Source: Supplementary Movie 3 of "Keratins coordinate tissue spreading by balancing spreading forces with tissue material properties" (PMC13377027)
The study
The authors film living zebrafish embryos during epiboly, when the enveloping cell layer (EVL), a thin surface epithelium, spreads over the yolk cell. Actomyosin in the neighbouring yolk syncytial layer (YSL) pulls on the EVL margin. They change this pull and examine keratin filaments in EVL cells.

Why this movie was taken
It compares a control with an embryo whose YSL pull is reduced. Both are Tg(krt18:Krt18-GFP), so green shows GFP-tagged keratin 18. Left, "Control": 0.2% phenol red injected into the YSL. Right, "CAMypt": 100 pg of mRNA for constitutively active myosin phosphatase injected into the YSL to lower its contractility. Lateral view near the EVL-YSL boundary. 19 frames, about 10 min apart; the printed clock runs from 04:30 to 07:27 (hours after fertilization; the written description says 4.5-7.1). Scale bar 25 µm. There is no separate membrane or nuclear marker.

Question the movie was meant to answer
How do the amount and arrangement of keratin filaments in EVL cells change over time, and do they differ between the two embryos?

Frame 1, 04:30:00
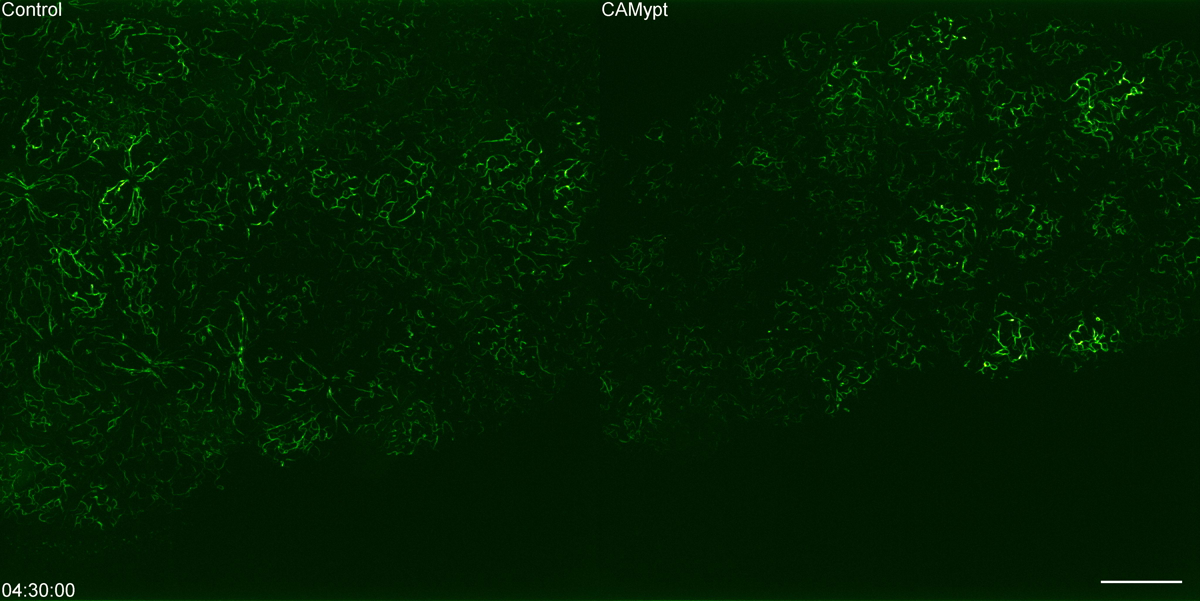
The EVL is a one-cell-thick surface epithelium whose marginal cells attach to the YSL, the syncytial layer of the yolk cell. As epiboly proceeds, YSL actomyosin pulls this margin toward the vegetal pole, and the EVL cells must stretch without tearing; in other work the contractile YSL ring assembles only at about 6 h (PMC8034978), so its pull should matter more later. Keratins are obligate heteropolymers, so Krt18 assembles with a type II partner. In other epithelia, these filaments anchor at desmosomes and form a scaffold that bears strain. CAMypt should keep YSL myosin dephosphorylated and so weaken the pull, testing whether EVL cells build keratin in response to load.

At 04:30, early in epiboly, the network is immature in both embryos. Krt18-GFP marks mostly short, curled, loosely connected filaments with wide gaps between them. It stops at the EVL margin except for a few specks just beyond it in the control. Amounts vary strongly between neighbouring cells, probably through uneven transgene expression or differing stages of assembly. Several control cells hold longer, straighter filaments arranged as mirror-image fans that meet at one point. These are probably dividing EVL cells, with the cleavage furrow gathering filaments between the daughters; the EVL is most proliferative at this stage (PMC8034978). CAMypt fragments are similarly short but clustered in separate cell-sized patches. The embryos therefore do not start identical, so the change within each matters more than this initial difference.

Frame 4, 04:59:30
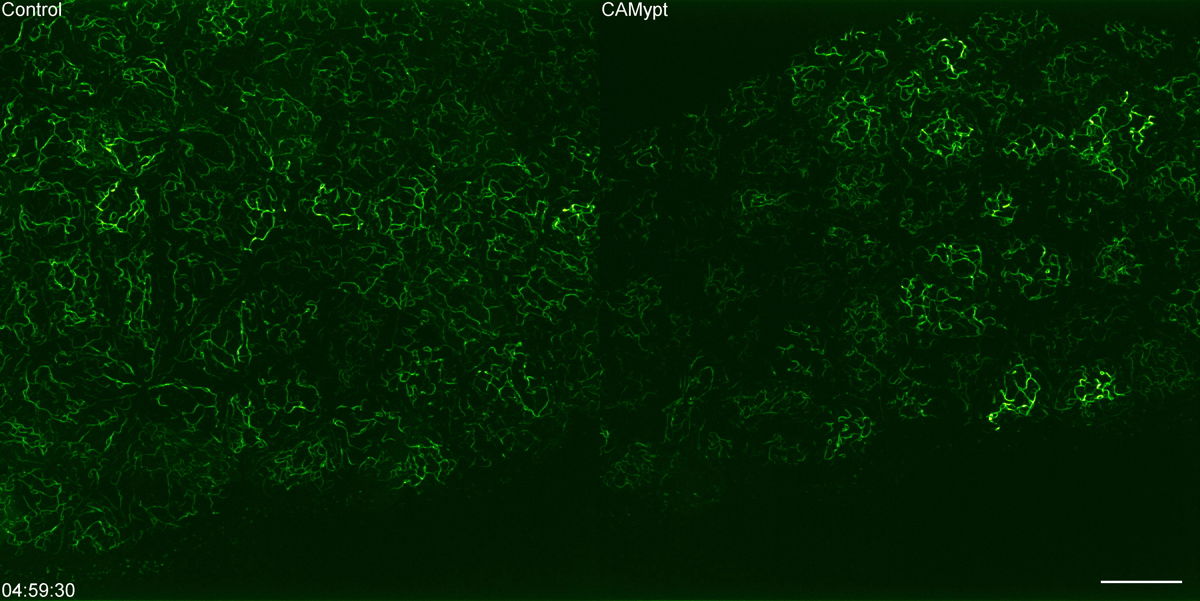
EVL cells in both embryos are assembling their keratin network while some of them divide, and the control sheet is further along. In the control, the short fragments have given way to longer Krt18 filaments that join into loops and meshes. These now fill most cells, including ones that were faint at 04:30, and the change builds steadily across the interval. Elongation, end-to-end joining of fragments and new keratin synthesis could all contribute.

Cell division does not wait for, or erase, this assembly. Some of the paired fans seen at 04:30 separate into two baskets, as expected of daughter cells, and a new pair appears in the control at 04:49. One CAMypt cell near the margin pinches into the same form by 04:59. Filaments persist through the pinching, so each daughter probably inherits a ready-made piece of network.

CAMypt cells also link curled pieces into open baskets. Wide keratin-poor zones persist between many of these, and many cells stay dim. Some assembly therefore proceeds under reduced pull, either as a developmental programme or through residual tension. The same cells remain brightest throughout, which favours uneven transgene expression as the cause of that variation.

The CAMypt sheet shifts toward the yolk side about twice as fast as the control (roughly 4 against 2 µm per 10 min). Much of it moves together with its margin, so drift or whole-sheet movement may contribute and displacement is a poor measure of pull.

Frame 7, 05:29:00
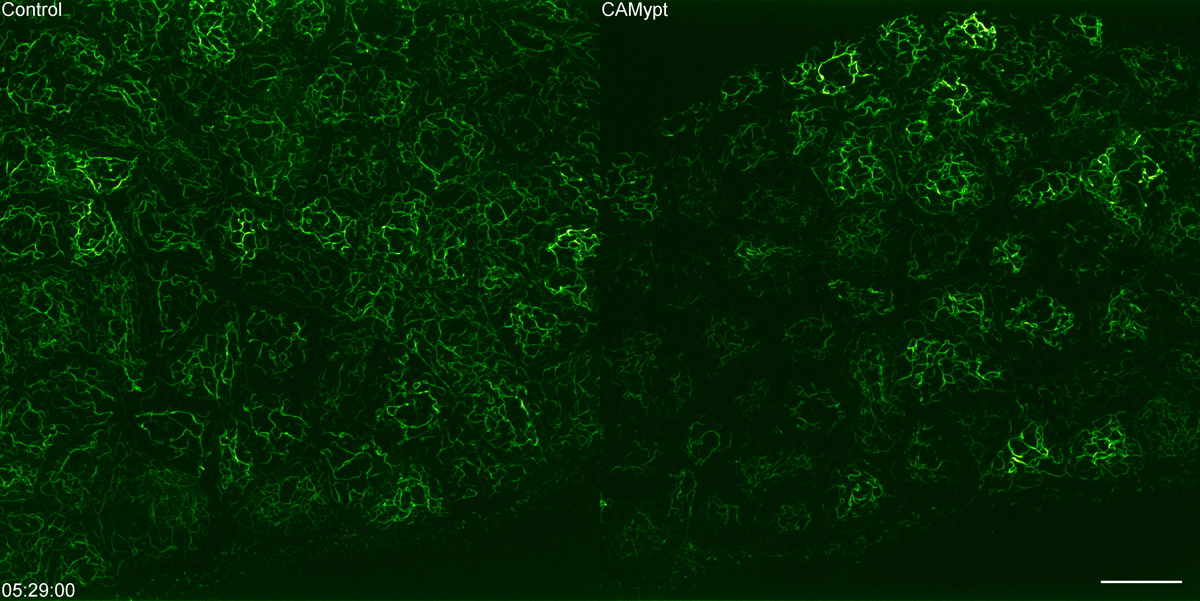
EVL cells in both embryos are now turning linked filaments into branched, closed meshes, and the control network remains the more continuous. In control cells, Krt18 filaments branch and join into fine nets, many arranged as rings around a keratin-poor centre, perhaps the nucleus. Longer, roughly parallel filaments flank narrow dark bands that are probably cell borders. The gradual change across the interval fits continued filament addition and joining, though Krt18-GFP alone cannot separate new synthesis from recruitment of soluble keratin.

CAMypt cells thicken their individual baskets with more cross-links, but broad keratin-poor zones still isolate them and faint cells stay sparse. One draws in at the waist, probably starting to divide, with filaments running through the neck. Reduced pull therefore still permits assembly within cells; weaker extension toward neighbours is consistent with a load requirement but could also reflect lower expression.

The Krt18 specks and short fragments beyond the margin, few at 04:30 and present along both margins by 04:59, are now denser. They follow the margin as a band on its yolk side, so the YSL itself is probably beginning to assemble keratin. The CAMypt sheet advances faster than the control, reinforcing that displacement does not report pull here.

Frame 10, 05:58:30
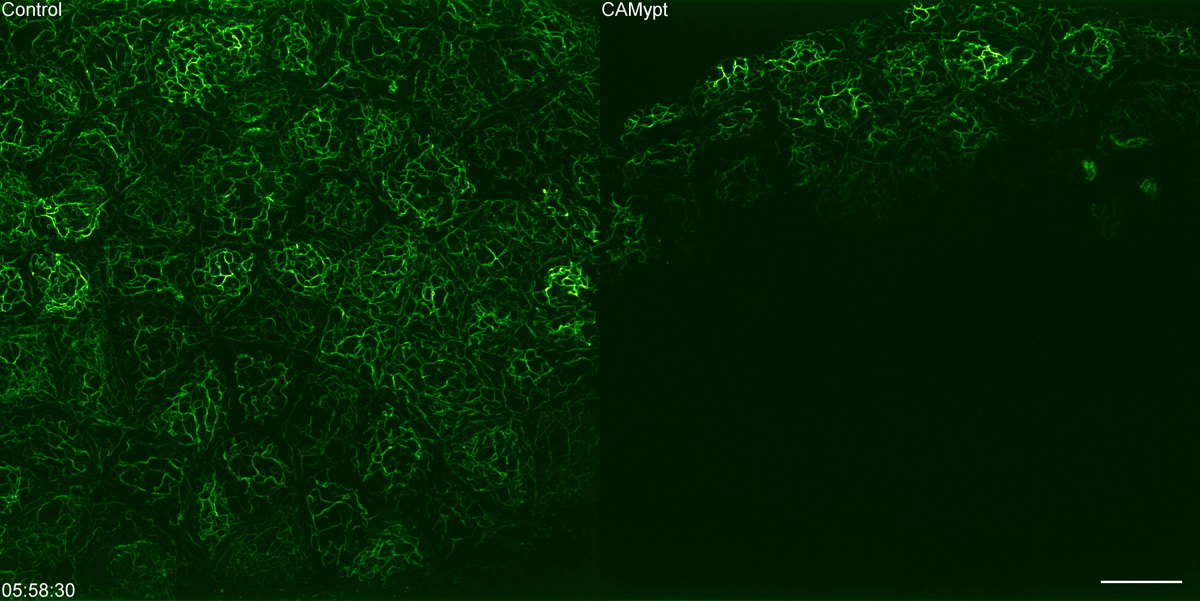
Control EVL cells keep consolidating their keratin into closely woven meshes. Krt18 filaments fill more of each cell, and many form closed nets around a keratin-poor centre, now including cells near the vegetal margin. The sheet's cells shift vegetally and the margin largely leaves view, consistent with continuing epiboly, so network building accompanies spreading.

Through 05:48, the CAMypt cells still in view also progress: thin filaments run around the outside of some baskets and already trace a few polygonal edges. Reduced pull therefore does not block peripheral extension, which softens my earlier contrast. Two CAMypt cells also appear to divide. The one that was narrowing at 05:29 pinches by 05:38 so that filaments fan out from the furrow into both halves, and a second pair of fans forms on the animal side. No such pair is evident in the control now, so CAMypt divisions may run later.

By 05:58, most of the CAMypt sheet has vanished. The fading sweeps in from the vegetal side without filaments fragmenting first, while animal-side cells keep bright networks, so this tissue probably left the focal volume rather than disassembling its keratin. Detachment or retraction cannot be excluded. A few compact Krt18 clumps, first seen at 05:48 beside the second dividing cell, remain visible without the sheet around them. They probably lie at a different depth, as rounded cells or fragments. Keratin amounts cannot be compared in the lost region.

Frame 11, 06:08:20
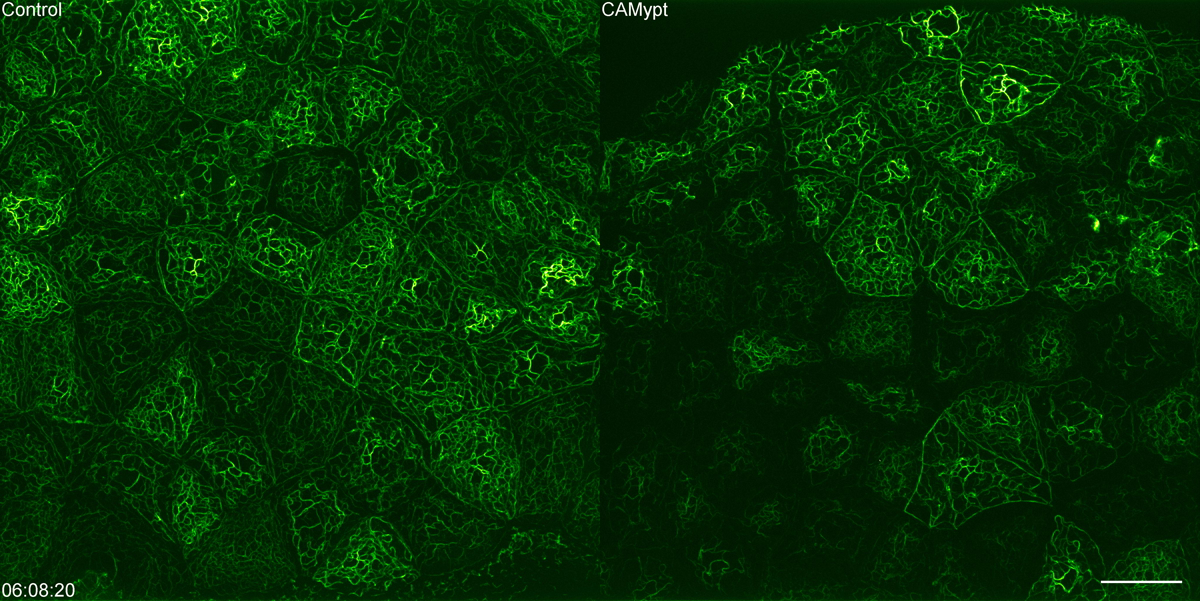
The CAMypt EVL was intact all along: its cells again cover the area that went blank at 05:58, many already holding closed Krt18 meshes. A sheet could hardly rebuild these networks in ten minutes, so the loss was a focal one, and I can now drop detachment or retraction as explanations. Compact Krt18 clumps are still there, now seen among intact neighbours, so they are separate bodies rather than remains of a lost sheet.

EVL cells in both embryos now show keratin along their edges. Filaments trace polygonal outlines, sometimes as paired strands either side of a narrow dark border, and converge at vertices where several cells meet. This fits anchorage at desmosomes, which would link the cells' networks, though no junction marker confirms it. Signal also jumps in both embryos and the control field is displaced against the direction of spreading, so refocusing and repositioning probably revealed rims that were already forming; a few CAMypt cells had traced theirs by 05:38.

Control cells carry mesh almost throughout. CAMypt cells vary more: some have complete rims and dense nets, but many, especially vegetally, hold only faint central baskets. Reduced pull therefore permits mature networks in some cells; depth and expression still confound the sparse ones.

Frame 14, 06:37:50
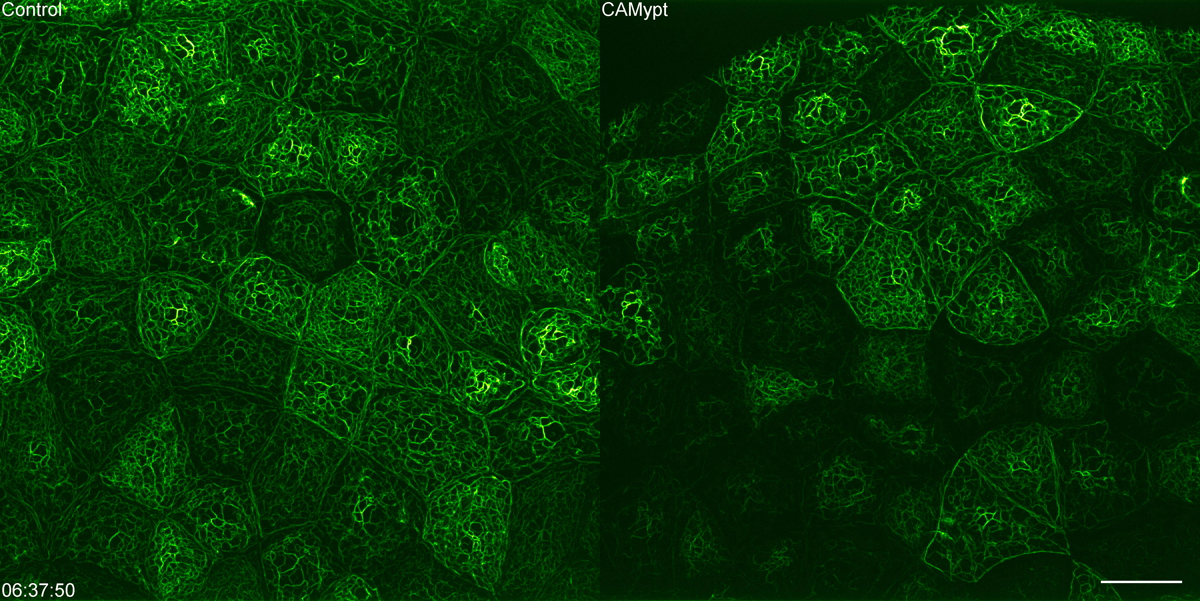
EVL cells in both embryos are now filling in existing keratin networks rather than laying out new ones. In the control, Krt18 filaments pack into finer meshes with smaller openings. One cell that held a tangled central clump gains encircling filaments out to its edge, and paired strands along borders become more continuous. Gradual change points to continued filament addition and branching, perhaps reinforcing the sheet as it moves vegetally. Thick star-shaped bundles persist for the whole half hour inside the same cells, so these are stable internal nodes, unlike the paired fans of dividing cells seen earlier. No clear dividing pair is recognisable in either sheet now, which fits the slowing of EVL proliferation known from about half-covered yolk onward (PMC8034978).

CAMypt cells on the animal side also gain denser mesh and clearer rims. Many vegetal cells keep only faint central baskets, even beside a well-outlined group, so depth alone is unlikely to explain them. Uneven expression or weaker assembly under reduced pull remain possible. One control cell likewise keeps a keratin-poor periphery, so incomplete filling is not unique to CAMypt.

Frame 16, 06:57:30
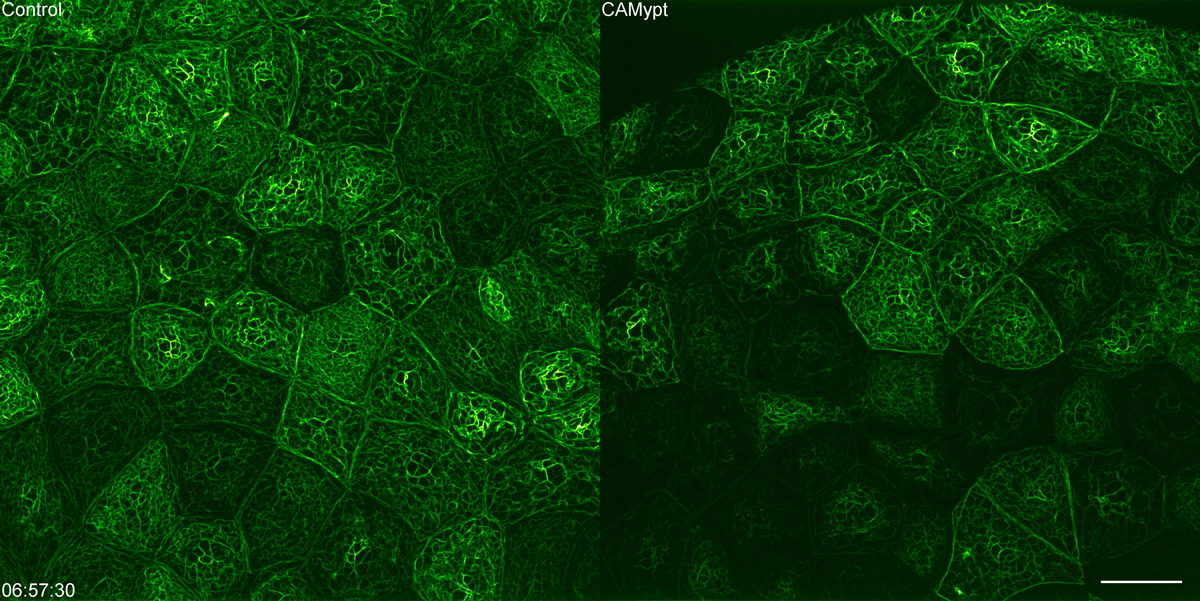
EVL cells in both embryos are now reinforcing their edges and filling remaining gaps, so keratin networks of neighbouring cells come to abut. In the control, Krt18 strands along many borders draw together into brighter, straighter bands that meet at vertices, while one central cell's mesh becomes much finer. The control cell I noted for its keratin-poor periphery now fills much of that zone, so its incompleteness was partly a delay. Straight borders would fit a sheet under tension, but nothing here measures it. Most star-shaped nodes persist, though one thick bundle fades, hinting at local turnover or a depth change.

CAMypt cells on the animal side thicken their rims too, and one cell's open basket spreads to a nearly polygonal outline. Many vegetal cells remain dim and sparse. Reduced pull thus does not stop maturation; the persistent shortfall fits weaker load-driven assembly, but low transgene expression could still explain it.

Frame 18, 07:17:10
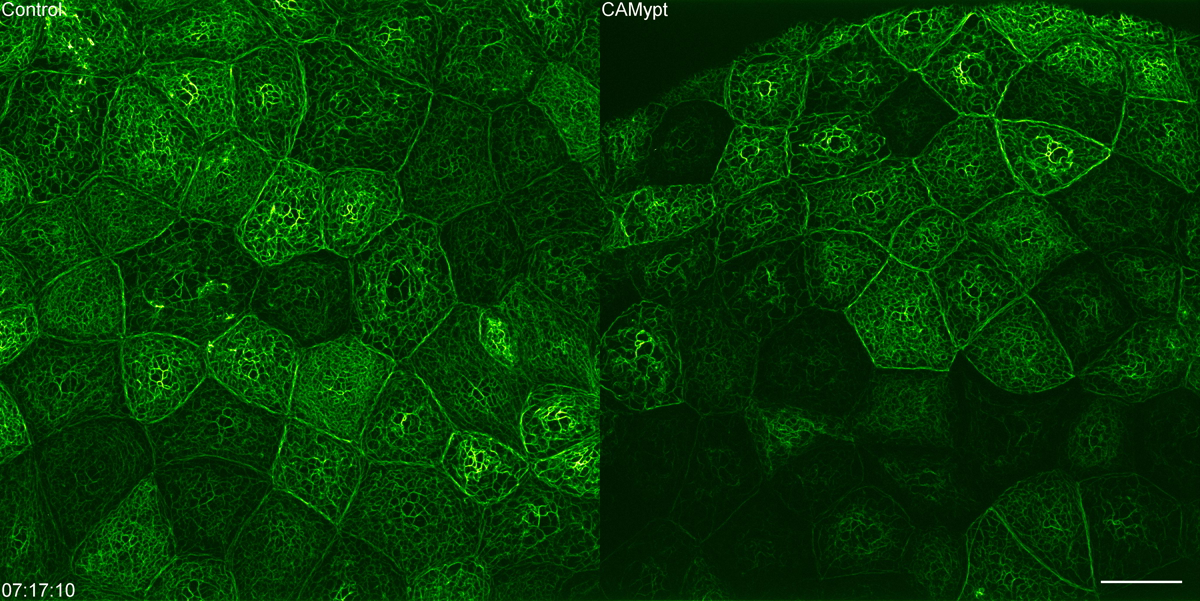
EVL cells in both embryos have largely stopped building new architecture and are consolidating what they have. In the control, individual Krt18 loops around keratin-poor centres and a cross-shaped node keep almost the same layout for 20 minutes, so the network travels with its cell while finer filaments fill in around it. Border strands become more continuous and meet at sharper vertices, and the slow-filling control cell now carries mesh nearly to its outline. Signal and fine detail rise gently in both embryos without a step, so steady filament addition explains this more simply than a change of focus.

One exception is mobile: beside the slow-filling cell, a thick curved Krt18 body moves roughly 8 µm from near the cell's edge toward its central node, while that node stays put. It may be a keratin aggregate inside the cell or a fragment lying above or below it.

CAMypt animal-side cells likewise hold crisp, straight rims, and the cell with the spreading basket now has an almost continuous peripheral ring. Straight borders are therefore no specific sign of strong YSL pull. Many vegetal CAMypt cells remain sparse, which fits weaker load-driven assembly but not uniquely. The control sheet shifts vegetally about 10 µm against 6 µm in CAMypt, as reduced pull would predict and the reverse of the first hour, though drift remains possible.

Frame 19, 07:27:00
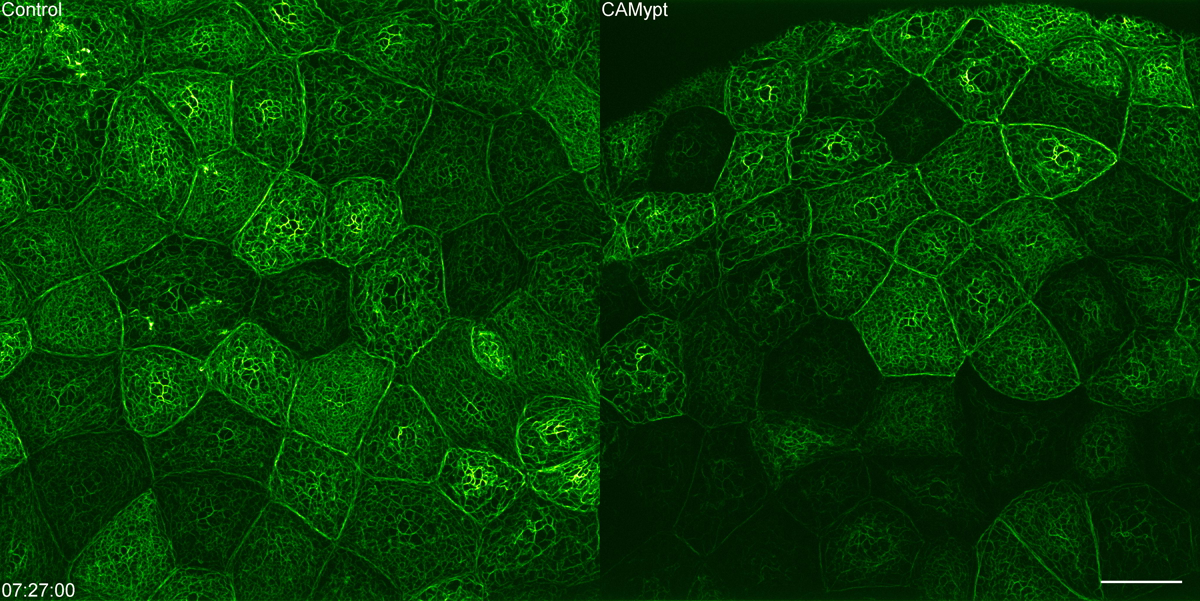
EVL cells in both embryos end the movie still consolidating the layout they already had. In the control, the cross-shaped node and most thick central bundles persist. One cell's large keratin-poor centre narrows as fine filaments come to cross it, either because mesh is closing over that region or because the focal plane has shifted slightly. Borders of dimmer control cells also become easier to trace, so faint cells can still have organised rims. A small, keratin-dense cell face stays wedged between larger neighbours, with no sign of expulsion.

CAMypt animal-side cells keep dense meshes and complete rims, while many vegetal cells stay faint and sparse, with only thin outlines. Much of the control sheet again moves vegetally somewhat farther than CAMypt.

Over three hours, both embryos therefore turn fragments into cell-wide networks, but the control does so more uniformly. That fits pull promoting keratin build-up, yet one embryo per condition, uneven expression and unequal starting states leave the cause unproven here.

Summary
The EVL is a thin epithelium that YSL actomyosin pulls vegetally during epiboly. Its Krt18 filaments probably join neighbouring cells through desmosomes into a strain-bearing scaffold, though this movie shows neither junctions nor load. At 04:30 cells in both embryos hold mostly short, curled, loosely connected filaments. Some EVL cells appear to divide, in the control mainly between 04:30 and 05:19 and in CAMypt between 04:59 and 05:48; their filaments fan out from the furrow and persist in both daughters. By 05:29 fragments have joined into meshes and baskets, often around a keratin-poor centre, and the control network is more continuous. The CAMypt sheet largely leaves focus at 05:58. By 06:08 cells in both embryos show keratin along polygonal edges, though refocusing probably made these rims appear sudden. From then to 06:57 meshes become finer and border strands more continuous. To 07:27 cells mainly consolidate, keeping most central nodes while they move. Control cells end almost uniformly filled; CAMypt animal-side cells also mature, but many vegetal ones stay sparse. Assembly thus proceeds under CAMypt, less evenly.

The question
Partly. Within each embryo the change is clear: Krt18-GFP signal rises and fragments become cell-wide meshes with rims (compare 04:30, 05:29, 06:08 and 07:27). The embryos differ in how evenly this happens: control cells fill more uniformly, while CAMypt cells keep keratin-poor gaps at 05:29 and many faint vegetal cells at 06:57 and 07:27. At 07:27 signal above background in the vegetal half of the view is about 90% of that in the animal half in the control, but about half in CAMypt. The paper's low-magnification pair (Supplementary Movie 2) also shows a CAMypt embryo dimmer than its control, with slower epiboly, but it is dimmer from 04:30 onward and across the whole sheet. Mature CAMypt cells show that the treatment slows or limits assembly at most, and only in some cells. That fits pull promoting keratin build-up but does not prove it. There is one embryo per condition, the starting states differ, transgene expression looks uneven, focus shifts, and pull is not measured. The CAMypt divisions may also run later, so a difference in developmental timing is possible. Sheet movement does not settle it: CAMypt moves faster in the first hour and slower after 06:08.

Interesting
Keratin meshes fill cell centres before continuous rims become visible, and thick star-shaped nodes then persist. Cells may build from a perinuclear scaffold outward. The untreated embryo in Supplementary Movie 1 shows the same order, with rims emerging gradually, so confidence is now moderate. Mouse embryo epithelium does the reverse, with keratin gathering first at desmosomes and filaments growing from them (PMC7010626). Z-stacks with nuclear and desmosome markers, plus photobleaching of nodes and rims, would test it.

Krt18 specks lie beyond both margins and grow denser by 05:29. The YSL probably assembles keratin itself: Supplementary Movie 5 shows similar specks beyond its control margin and an extensive filament network there in its CARhoA embryo. Confidence is fairly high for YSL keratin in general, moderate for these specks. A YSL membrane marker would settle it, and YSL keratin could itself respond to contractility.

EVL cells seem to keep filaments through cytokinesis, so daughters may inherit a network rather than rebuild one. Confidence is moderate, since no membrane or nuclear marker confirms the divisions. Filming Krt18 with such markers would test it.

Keratin-rich and keratin-poor cells abut sharply, and the brightest often stay so; controls in the companion movies show this mosaic too. If total keratin varies, the sheet could be a mechanical mosaic; if only the transgene varies, it is not. Antibody staining or an endogenous knock-in would settle the cause, and laser cutting of borders could compare tension.

